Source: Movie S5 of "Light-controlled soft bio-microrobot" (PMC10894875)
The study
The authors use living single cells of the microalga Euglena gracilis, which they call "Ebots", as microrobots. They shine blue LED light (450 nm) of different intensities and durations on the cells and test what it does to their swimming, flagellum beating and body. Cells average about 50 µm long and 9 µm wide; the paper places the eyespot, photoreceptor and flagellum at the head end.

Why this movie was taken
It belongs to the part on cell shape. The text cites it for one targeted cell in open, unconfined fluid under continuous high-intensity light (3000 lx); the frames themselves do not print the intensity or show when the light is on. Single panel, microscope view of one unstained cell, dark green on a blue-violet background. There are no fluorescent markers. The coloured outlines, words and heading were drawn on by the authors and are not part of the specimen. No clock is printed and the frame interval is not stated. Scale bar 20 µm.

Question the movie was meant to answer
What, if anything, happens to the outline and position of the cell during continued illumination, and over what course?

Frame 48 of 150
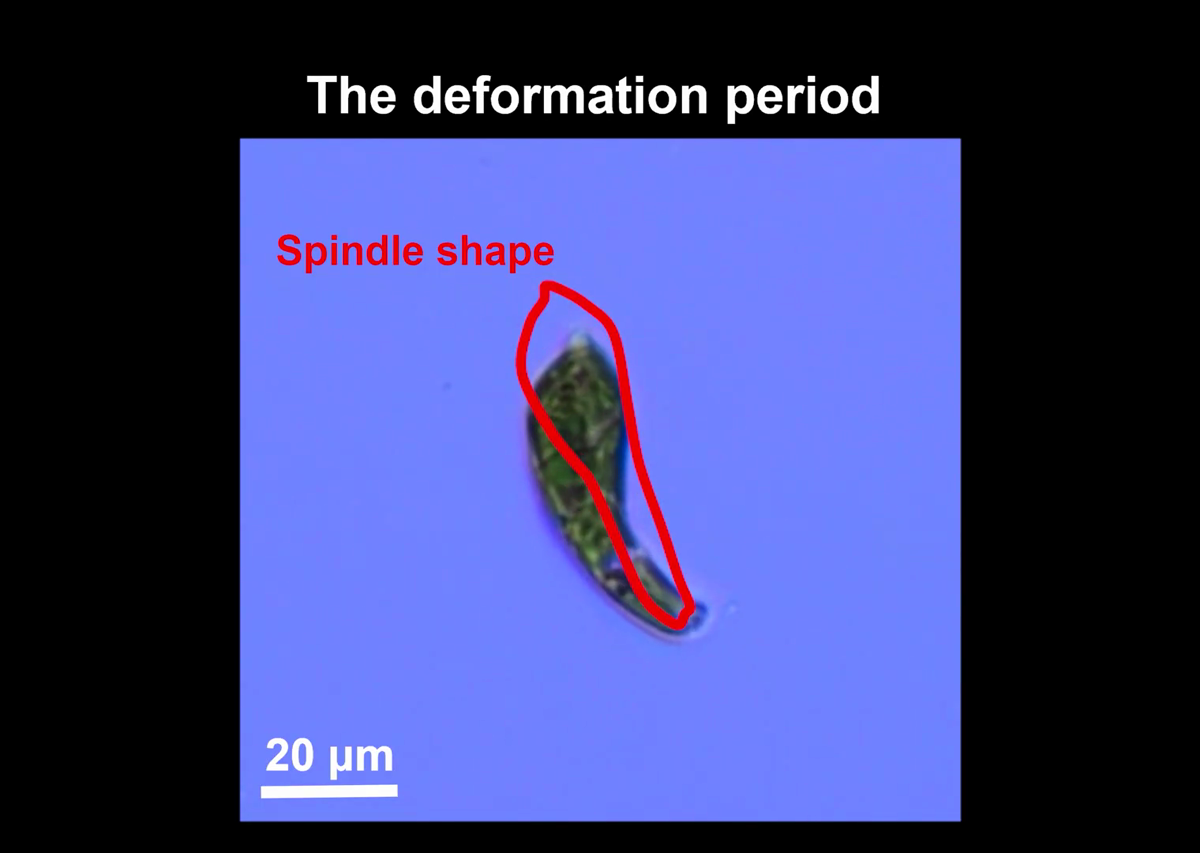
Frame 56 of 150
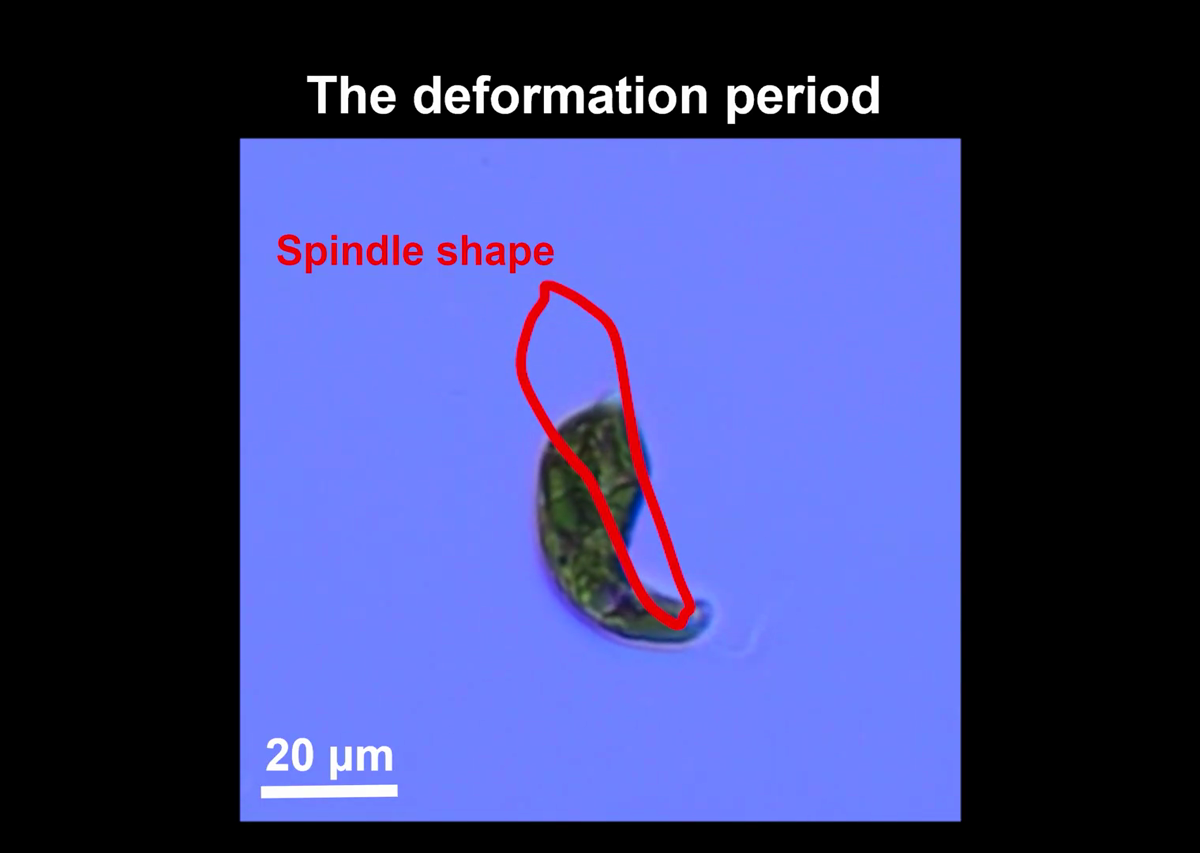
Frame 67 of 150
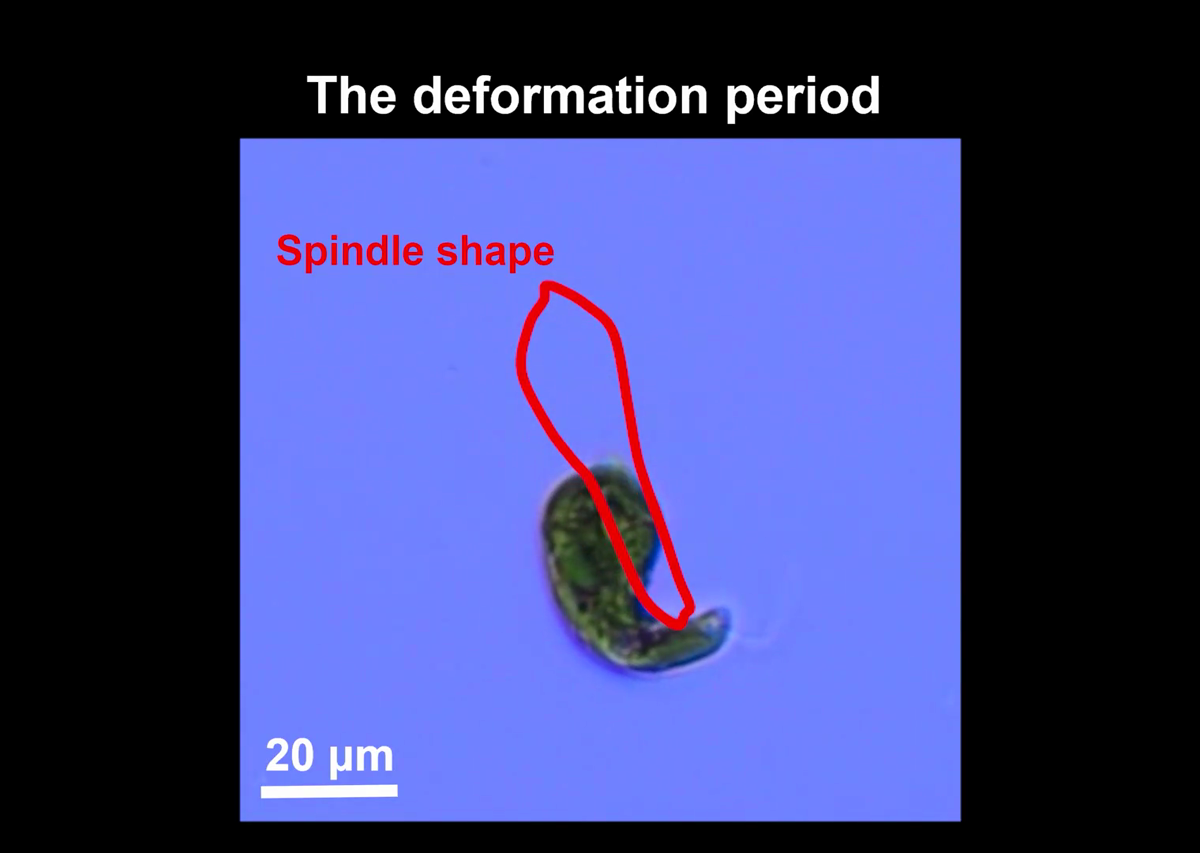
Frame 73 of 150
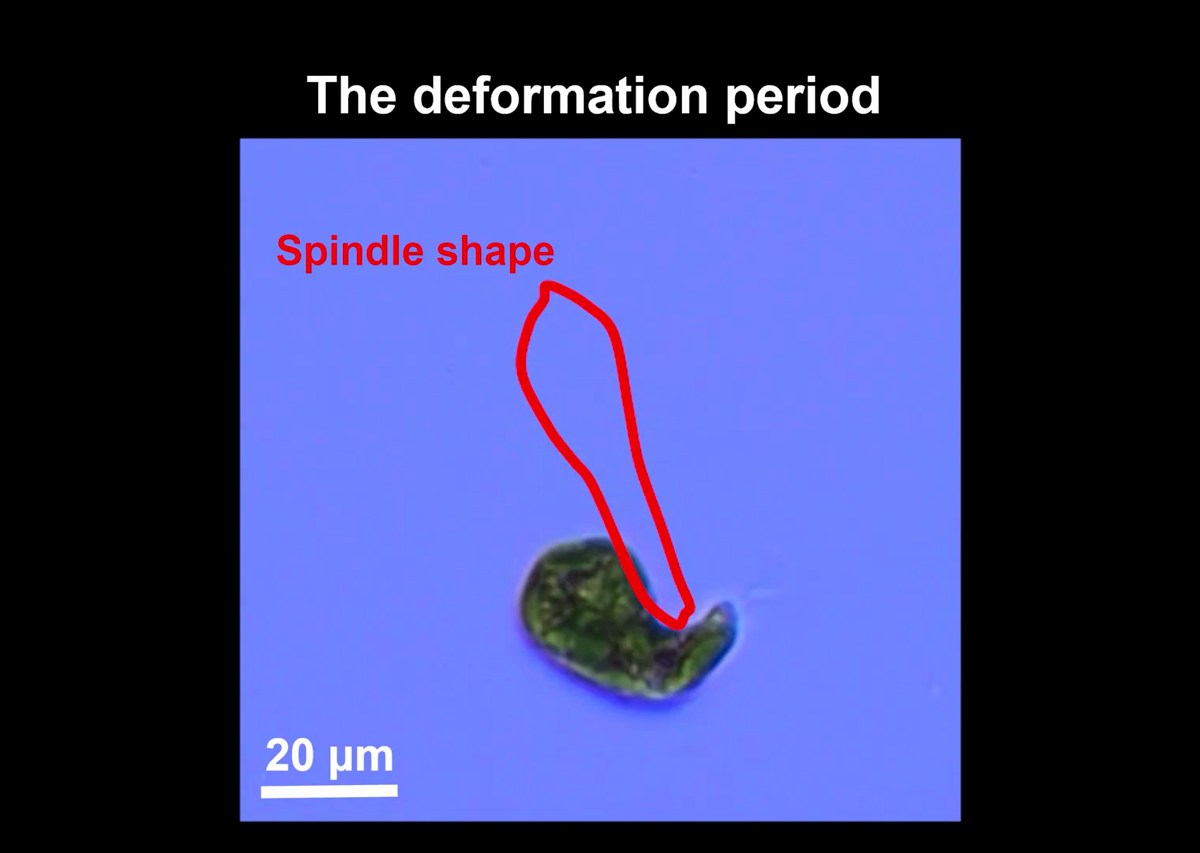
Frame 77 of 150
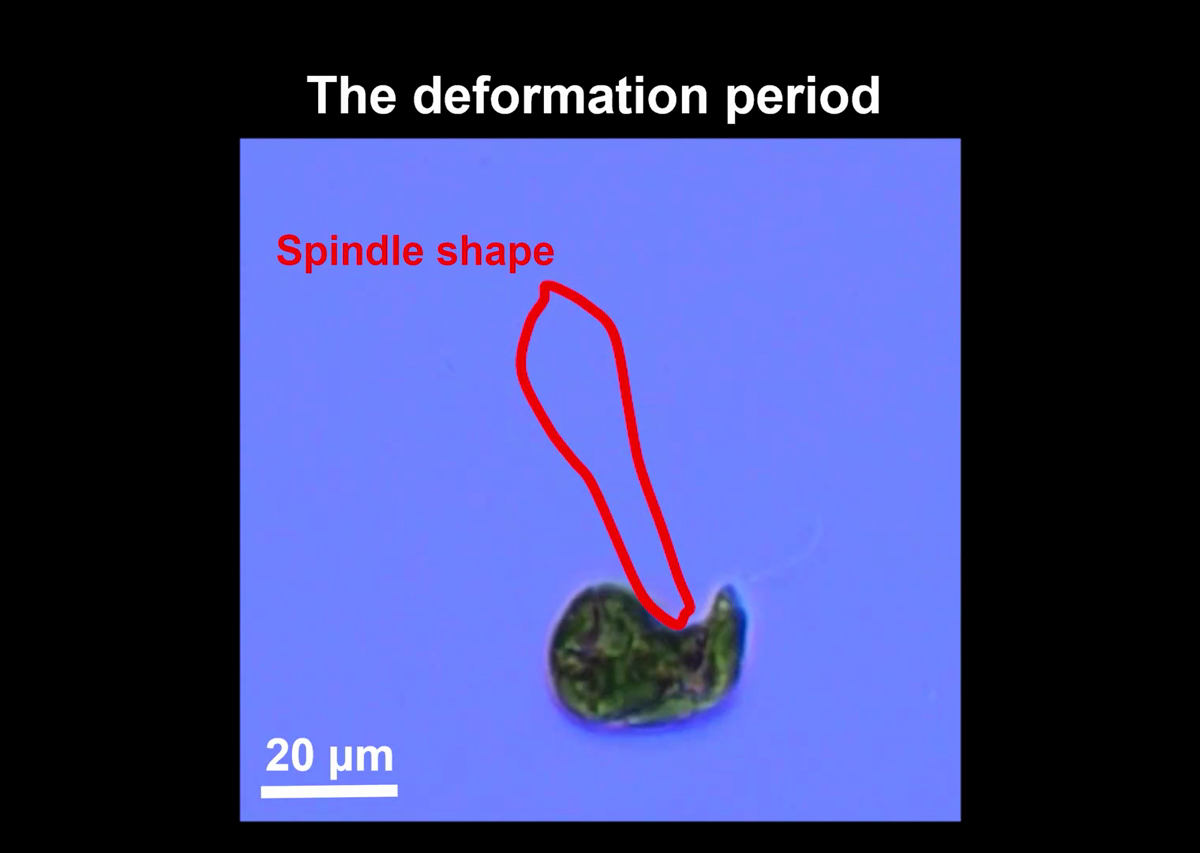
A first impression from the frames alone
Shape cycle is non-reciprocal: the cell contracts through a hooked crescent but re-extends through a nearly straight teardrop. Seen: at similar end-to-end lengths the two halves of the cycle differ. Near 47 µm the contracting cell is a crescent (frame 48), while the re-extending cell is gently curved (about frame 131-133). Near 37 µm it is sharply bent (frame 56), but on return it is a wide teardrop with a short beak (about frame 123). Established: in viscous flow a shape cycle that retraces itself gives no net displacement, whereas one that does not retrace can move or turn the body, and euglenoid metaboly can act as a swimming stroke. Inference: the loop in shape space could contribute to the roughly 30 µm shift and the reorientation, in addition to the flagellum. Roll and tilt at frames 84-110 could exaggerate the difference.

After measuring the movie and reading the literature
Euglena folds up bent, unfolds nearly straight
In the one cell and one cycle filmed, a Euglena said to be under strong blue light shortened by curling into a crescent but lengthened again looking nearly straight, and ended turned by about 210 degrees; whether the shape cycle caused any of that turning was not tested.

First, what could not be tested. This is one cell and one cycle (1 of 1), filmed in projection. None of the five other movies opened shows an unconfined cycle in the frames sampled. There are no tracers, no 3D, no light log and no deflagellated or unlit unconfined control. That the shape cycle moves or turns the cell is therefore untested.

What is seen: the cell shortens by one set of shapes and lengthens by another. Contracting, it hooks at the neck into a crescent with midline bend up to about 77 degrees; re-extending, a beak grows from a rounded body with bend 19-29 degrees. The gap survives matching by arc length (44.4 um: 71 vs 22 degrees). At end-to-end lengths of 35-44 um, best-aligned outlines overlap 0.76-0.80, against 0.90-0.96 for same-phase frames. At 47 um, one of the first reader's examples, the contrast is weak (0.85 vs 0.88).

Could a hidden bend explain this? Partly, early in the return. Projected area is lower, texture softens, the beak vanishes at frames 98-107, and around frame 116 the cell is shorter than a contracting cell of equal width. From about frame 123 the reverse holds: at equal width the returning cell is longer end to end (40.7 vs 35.1 um; 43.7 vs 36.0 um), which an equal hidden bend would not give.

The centroid shifts 36 um but the head tip about 17 um, so much of the shift is the body swinging round. Heading changes about 210 degrees. Fitted rotation is small while the bend forms, though the first fit is poor; it totals 141 degrees over frames 62-86, when the bent cell turns in near-rigid steps while also rounding up, then 27 degrees in re-extension; about 45 degrees is unassigned. A flagellum is visible. The paper's flagellar spin at 3000 lx is 150 degrees/s; my rough clock from Fig 3b gives about 130. I infer a flagellar turn of a cell that happens to be folded, but body-shape effects are not excluded.

The source pictures the sequence in Fig 3b yet scores only aspect ratio and says the shape returns. The nearest opened paper, EuMoBot, already describes euglenoid movement as a non-reciprocal cycle. What remains is one instance with a sideways hook. Verdict: observation real in projection; interpretation undecided.

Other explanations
1) The body stroke itself drives the shift or turn (first reader). For: the two paths differ in projection; most centroid movement is in the contraction half; the cell deforms during the turn. Against: little fitted rotation while the bend forms, though the 42-50 fit is poor; a flagellum is present. Untested. About 0.2 as main cause; 0.4 as some contribution.

2) Projection: the return bend is hidden along the optical axis. For: lower projected area, softer texture, beak out of view at 98-107, and at width 18.5 um the return is shorter in projection (31.5 vs 33.4 um). Against: from about frame 123 the return cell is LONGER end to end than the contracting cell at the same width (40.7 vs 35.1 um; 43.7 vs 36.0 um). An equal hidden bend would not lengthen the projection; this assumes width tracks true length. A 180 deg roll is disfavoured by the mirror test. About 0.15 that it explains most of the difference from frame 123 on; about 0.4 for frames before about 117.

3) Drift. Centroid moves only 1-2 um per segment at 86-110, so steady drift does not explain it; transient flow is not excluded without tracers. About 0.1.

4) Overlay or segmentation artefact. The difference is plain in raw frames and exceeds the same-phase control at 35-44 um. Below 0.05.

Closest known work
Nearest: PMC6283989 (EuMoBot, opened in part). Same: euglenoid movement is a large shape cycle; low Reynolds number swimming needs a non-reciprocal change; an anterior-to-posterior wave moves the cell forward; deformation is believed to follow strong stimuli including light. Differs: a peristalsis-like wave in Eutreptiella and a robot. Left as new: only that one E. gracilis cell hooks sideways on contraction and extends nearly straight.

PMC10894875 (source, opened): pictures the shapes; reports wriggling forward; no path comparison found.
PMC11074283 (commentary, opened by keyword): repeats light-controlled deformation.
PMC11588070 (E. gracilis flagellar beat switching, opened by keyword): no match for body-deformation words.
PMC5325543 (photophobic responses, opened by keyword): no match for deformation words; its abstract lists on-site rotation under strong blue light.
PMC8075587 (flagellar mechanics): abstract only, not opened.
From memory, not found by search and not opened: Arroyo 2012 and Noselli 2019 on metaboly. These may already show the same thing.

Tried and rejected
- First segmentation picked up the black border (all areas 56988 px); replaced in a check.
- Midline bend sign flips because ends are unordered; only magnitudes are used.
- First focus script crashed at a frame with no uncovered edge; redone in a check.
- Automatic head track is unreliable in about frames 86-110, where the beak is hidden; the turn is taken from outline registration.
- My earlier argument that the return body is wider at equal end-to-end length (17.4 vs 16.2 um) does not by itself rule out a hidden bend: at equal arc length (about 38.3 um) it is narrower (17.4 vs about 18.5 um). Replaced by the width-matched length comparison.
- Volume of revolution was dropped as a test of tilt, because it is not conserved.
- An earlier solidity range for the return (0.88-0.97) was wrong; it is 0.86-0.97.
- Of nine literature searches, only the EuMoBot paper was a direct match on euglenoid stroke.

